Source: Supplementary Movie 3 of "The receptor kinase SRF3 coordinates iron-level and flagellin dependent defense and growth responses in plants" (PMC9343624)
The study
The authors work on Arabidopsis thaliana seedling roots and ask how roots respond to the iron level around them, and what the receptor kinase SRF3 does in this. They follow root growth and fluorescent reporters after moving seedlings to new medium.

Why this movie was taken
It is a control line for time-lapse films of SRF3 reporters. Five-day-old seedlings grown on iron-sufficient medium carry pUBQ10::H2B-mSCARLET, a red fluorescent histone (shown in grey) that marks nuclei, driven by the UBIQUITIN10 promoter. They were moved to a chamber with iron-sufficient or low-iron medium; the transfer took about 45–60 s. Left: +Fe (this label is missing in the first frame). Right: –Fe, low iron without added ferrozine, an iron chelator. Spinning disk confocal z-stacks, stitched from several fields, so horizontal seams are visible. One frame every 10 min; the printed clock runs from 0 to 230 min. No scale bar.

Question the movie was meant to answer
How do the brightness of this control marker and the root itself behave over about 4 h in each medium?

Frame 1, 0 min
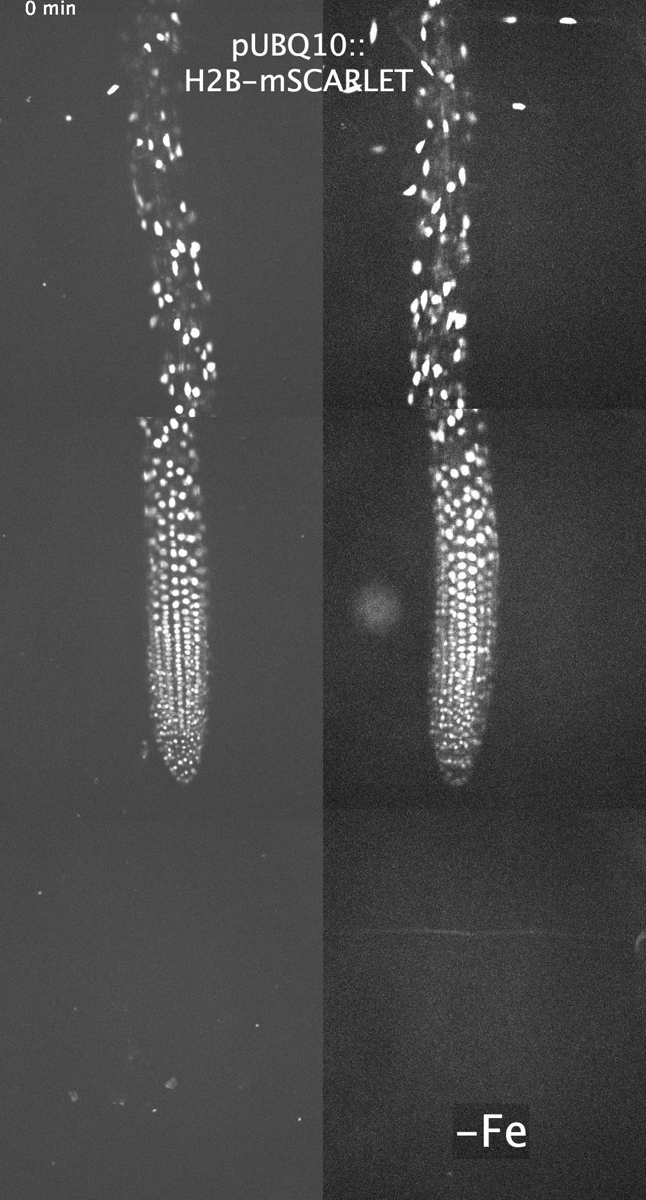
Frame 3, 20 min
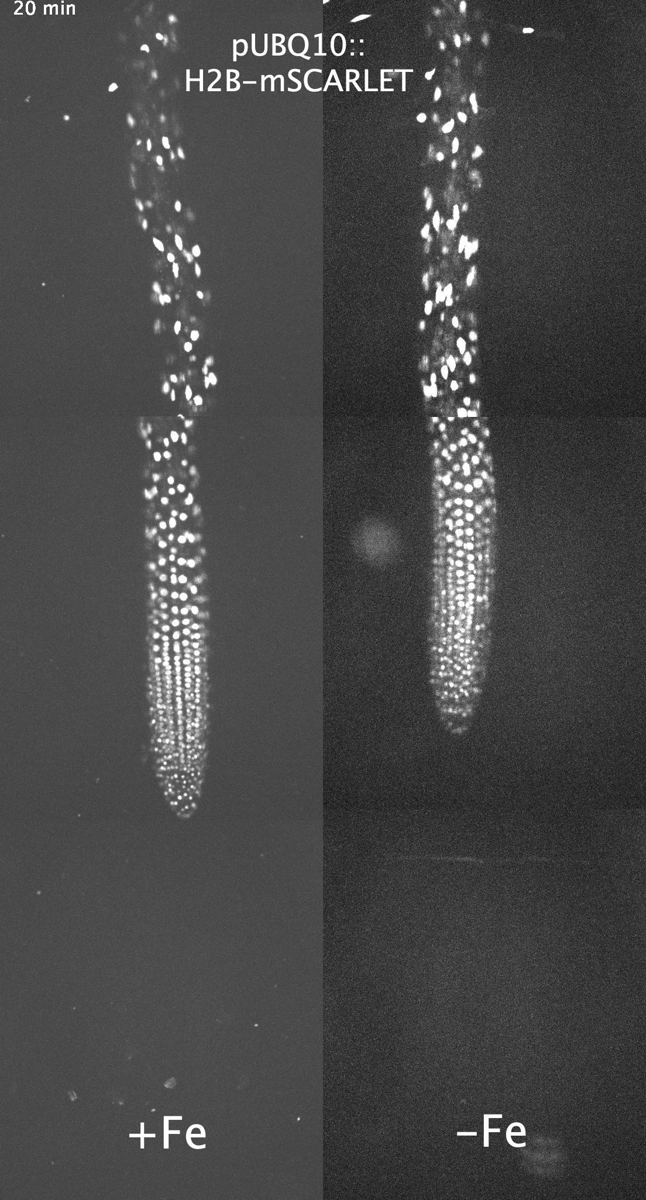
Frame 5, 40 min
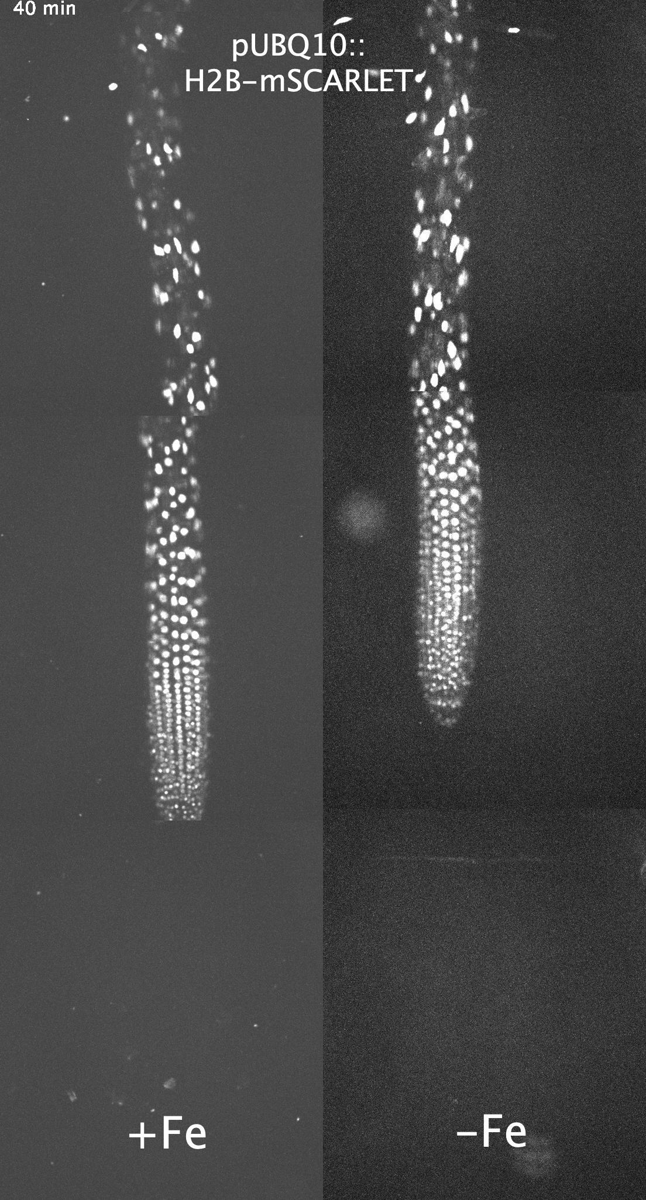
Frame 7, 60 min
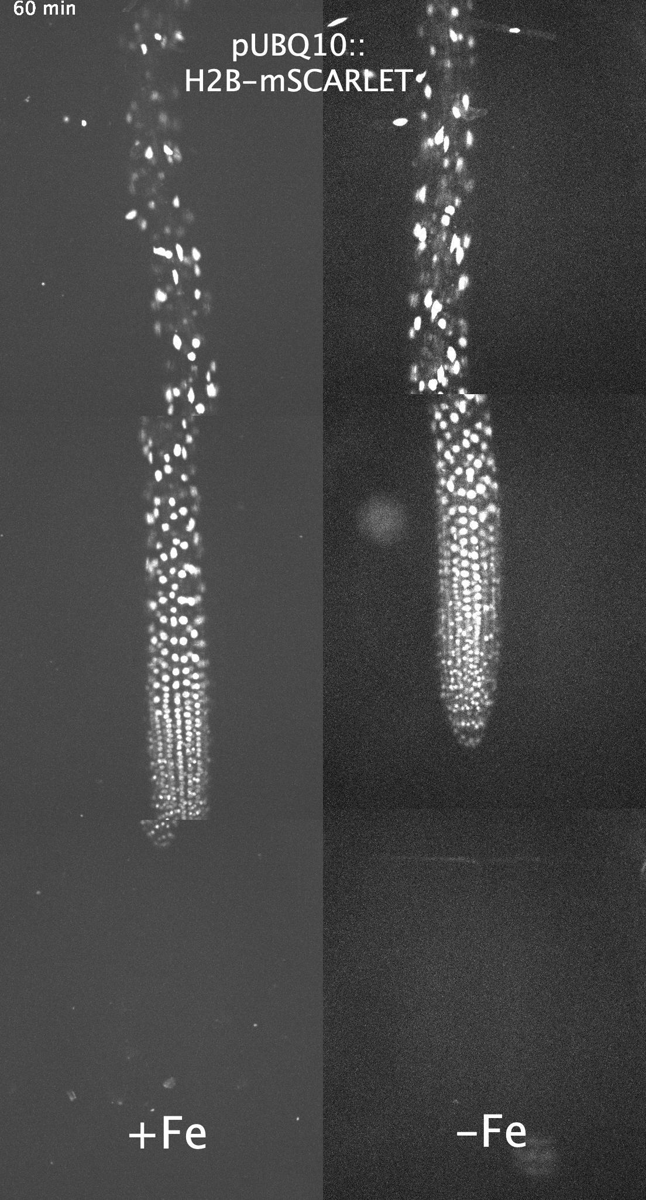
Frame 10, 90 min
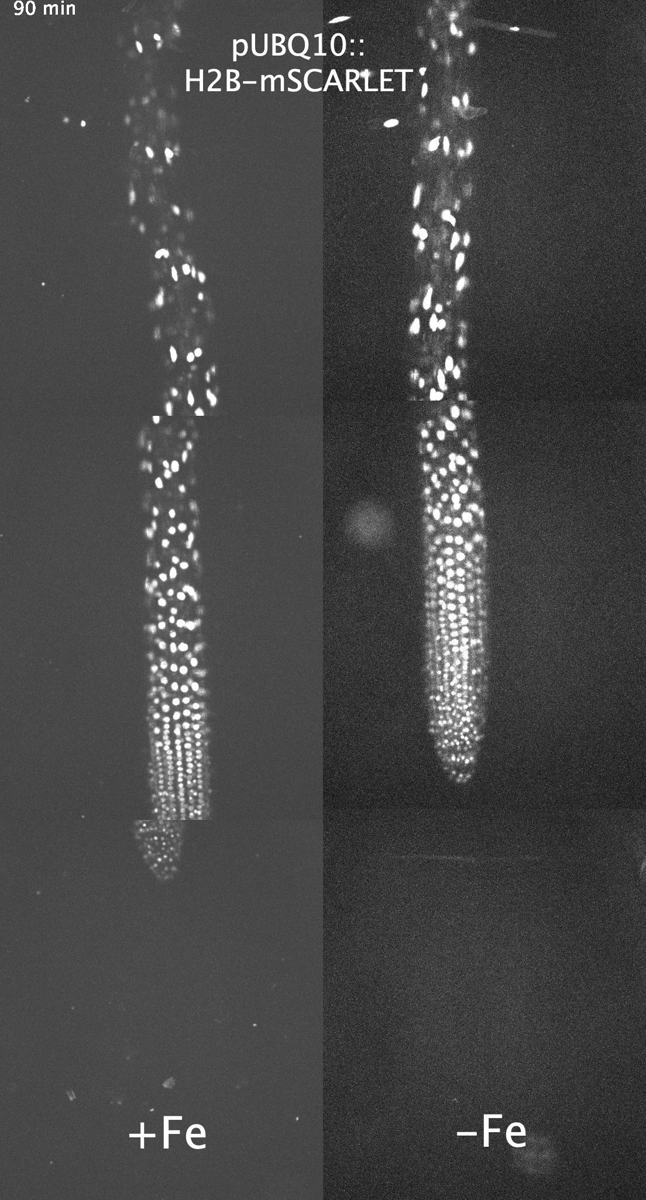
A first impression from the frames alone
The two roots start in different growth states, and –Fe opens an elongation zone during the film. In frame 1 the –Fe packed files are clearly longer than those of +Fe, and closely spaced, more mature nuclei lie almost directly above them. The +Fe root already has a stretch of separated nuclei above its meristem. By late frames a similar sparse stretch has opened in –Fe, while its speed rises and then holds. Root speed depends on how many cells are elongating, so the early –Fe lag may reflect few cells in expansion at transfer, such as recovery from an earlier check in growth. On that reading, low iron would not be the cause. The difference in spacing is seen; the recovery is inference. It matters because it confounds the two-root comparison exactly where they differ most, in the first hour.

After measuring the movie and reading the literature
Two compared roots began in different growth states
About a minute after transfer, the low-iron root in this film (one root per medium) already had more crowded nuclei and a shorter stretching zone than its control; their speeds met at about 85 minutes, more because the control slowed than because the low-iron root sped up, so this pair cannot show an early effect of iron.

First, the limits. This film holds one root per medium, nothing before transfer and no cell walls. Cause cannot be shown; recovery from an earlier check is a guess. The one available test of mechanism, starting zone length against early speed in five roots, came out weak.

What is seen is a mismatch. About a minute after transfer, nuclei 240-400 px behind the tip are denser in the low-iron root, 39.7 against 31.1 per 100 px. So are those further back, in tissue that matured earlier, 29.3 against 21.4. During the film the low-iron values fall to 26.9 and 17.2. Mature tissue in that root keeps its count, although counts nearer the tip drift down a little. The sharp step to mature nuclei is partly a stitching effect, as it lies on a seam.

Tracking within tiles shows how growth differs. Early on, the low-iron growth zone is about 230-270 px long and the control's 395-440 px; peak strain rates are closer, 0.21-0.25 and 0.27-0.30 per hour. But the low-iron zone stays in place and shows no clear widening. It does not 'open' in the sense of motion.

The reader missed that the control slows from 17.6 to about 10 px per 10 min, while low iron rises from 5-9 to about 11. They meet at about 85 min. Most of the closing comes from the control.

Other films weaken iron as the cause but also limit the alternative. Of three testable movies, all have roots with different early speeds, in varying order. Movie 4's low-iron root starts fast, dips and recovers. Movie 5's low-iron root nearly doubles its speed, outpacing its control, but by a rising strain rate in a shortening zone. Movie 1's low-iron root is slower throughout, as an iron effect would predict. The Movie 5 pair does not converge, so I withdraw the idea of a common rate.

The paper plots growth from zero at transfer, wild type n = 36 and 26, and finds significance at 4 h. Those averages do not rest on this pair. Supplementary Fig. 5a, now opened, shows a marker boundary closer to the tip after 2 h with ferrozine (p = 0.005): iron may act on zonation within hours, though not within a minute. No panel I saw shows starting state.

The link between zone length and growth rate is known, r = 0.93 across lines (PMC11085590). What remains is a modest caution about this pair: do not read its first 90 minutes as an iron response. Filming roots before transfer and matching them would settle it.

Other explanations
1. Low iron slows growth within minutes (about 10-15% as main cause of the early gap). For: -Fe slow from the first interval here and in Movie 1. Against: cannot explain spacing at frame 1; -Fe speeds up while still in low iron in Movies 3 and 5; Movie 4 -Fe starts fast.
2. Transfer or handling shock (about 35% as a contributor; compatible with the kept claim). For: +Fe here and -Fe in Movie 4 both slow early, then recover. Against: the two Movie 5 roots and the -Fe root here speed up instead; shock cannot set spacing in a minute.
3. Optical depth or display differences make -Fe look denser (about 20% for part of the offset). For: more nuclei in its mature tissue too (26 vs 16), slightly wider, different scaling, detections drift. Against: velocity profiles do not use counts.
4. Stitching artefact: rejected for speed within tiles; density and zone fits near the seam carry its uncertainty; accepted for the abrupt step at the seam.
5. Stable individual difference rather than recovery (about 30%). For: the Movie 5 pair does not converge. Against: the pair here does.
6. Change in strain rate rather than in zone length (about 40% as the main route of the -Fe rise). For: Movie 5 -Fe; late -Fe strain rate here.

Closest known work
PMC11085590 (opened in passages), the nearest: 1575 Arabidopsis seedlings of 162 lines; elongation-zone length correlates with elongation rate (r = 0.93), zone length 0.25-0.8 mm. Same: zone length varies widely between roots and goes with speed. Differs: line averages, no transfer or iron. Left as new: only that this published pair was unmatched at the start; across the 5 roots measured here the length-speed link is weak. PMC9343624 (source, opened): low iron shortens elongated cells by 12 h. Seen in listings only: PMC10671601 (same logistic velocity-profile method), PMC3620058 (ammonium shortens the zone), PMC11148066 (RoPod: low-handling imaging, because root sensitivity harms reproducibility). Four searches in all; none listed a report of a starting mismatch in iron time-lapses.

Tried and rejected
Raw tip position as a growth measure: rejected for stage jumps, moving seams and hidden material. Blob tracking by maximum brightness failed in several frames; template matching replaced it, with one weak match (frame 19, 0.44). Along-file spacing became noisy beyond about 280 px, so density was used. No absolute units: no scale bar. Zone length as predictor of early speed in 5 roots: weak, one clear counter-example. Relaxation to a common rate: rejected. -Fe speeding up by widening its zone: not shown here, opposite in Movie 5 -Fe. Movie 4 +Fe has large stage jumps, so it was not fitted and its rate is rough; Movie 5 +Fe was corrected by its own mature tissue. The Movie 4 and 5 fits omit seam gaps.

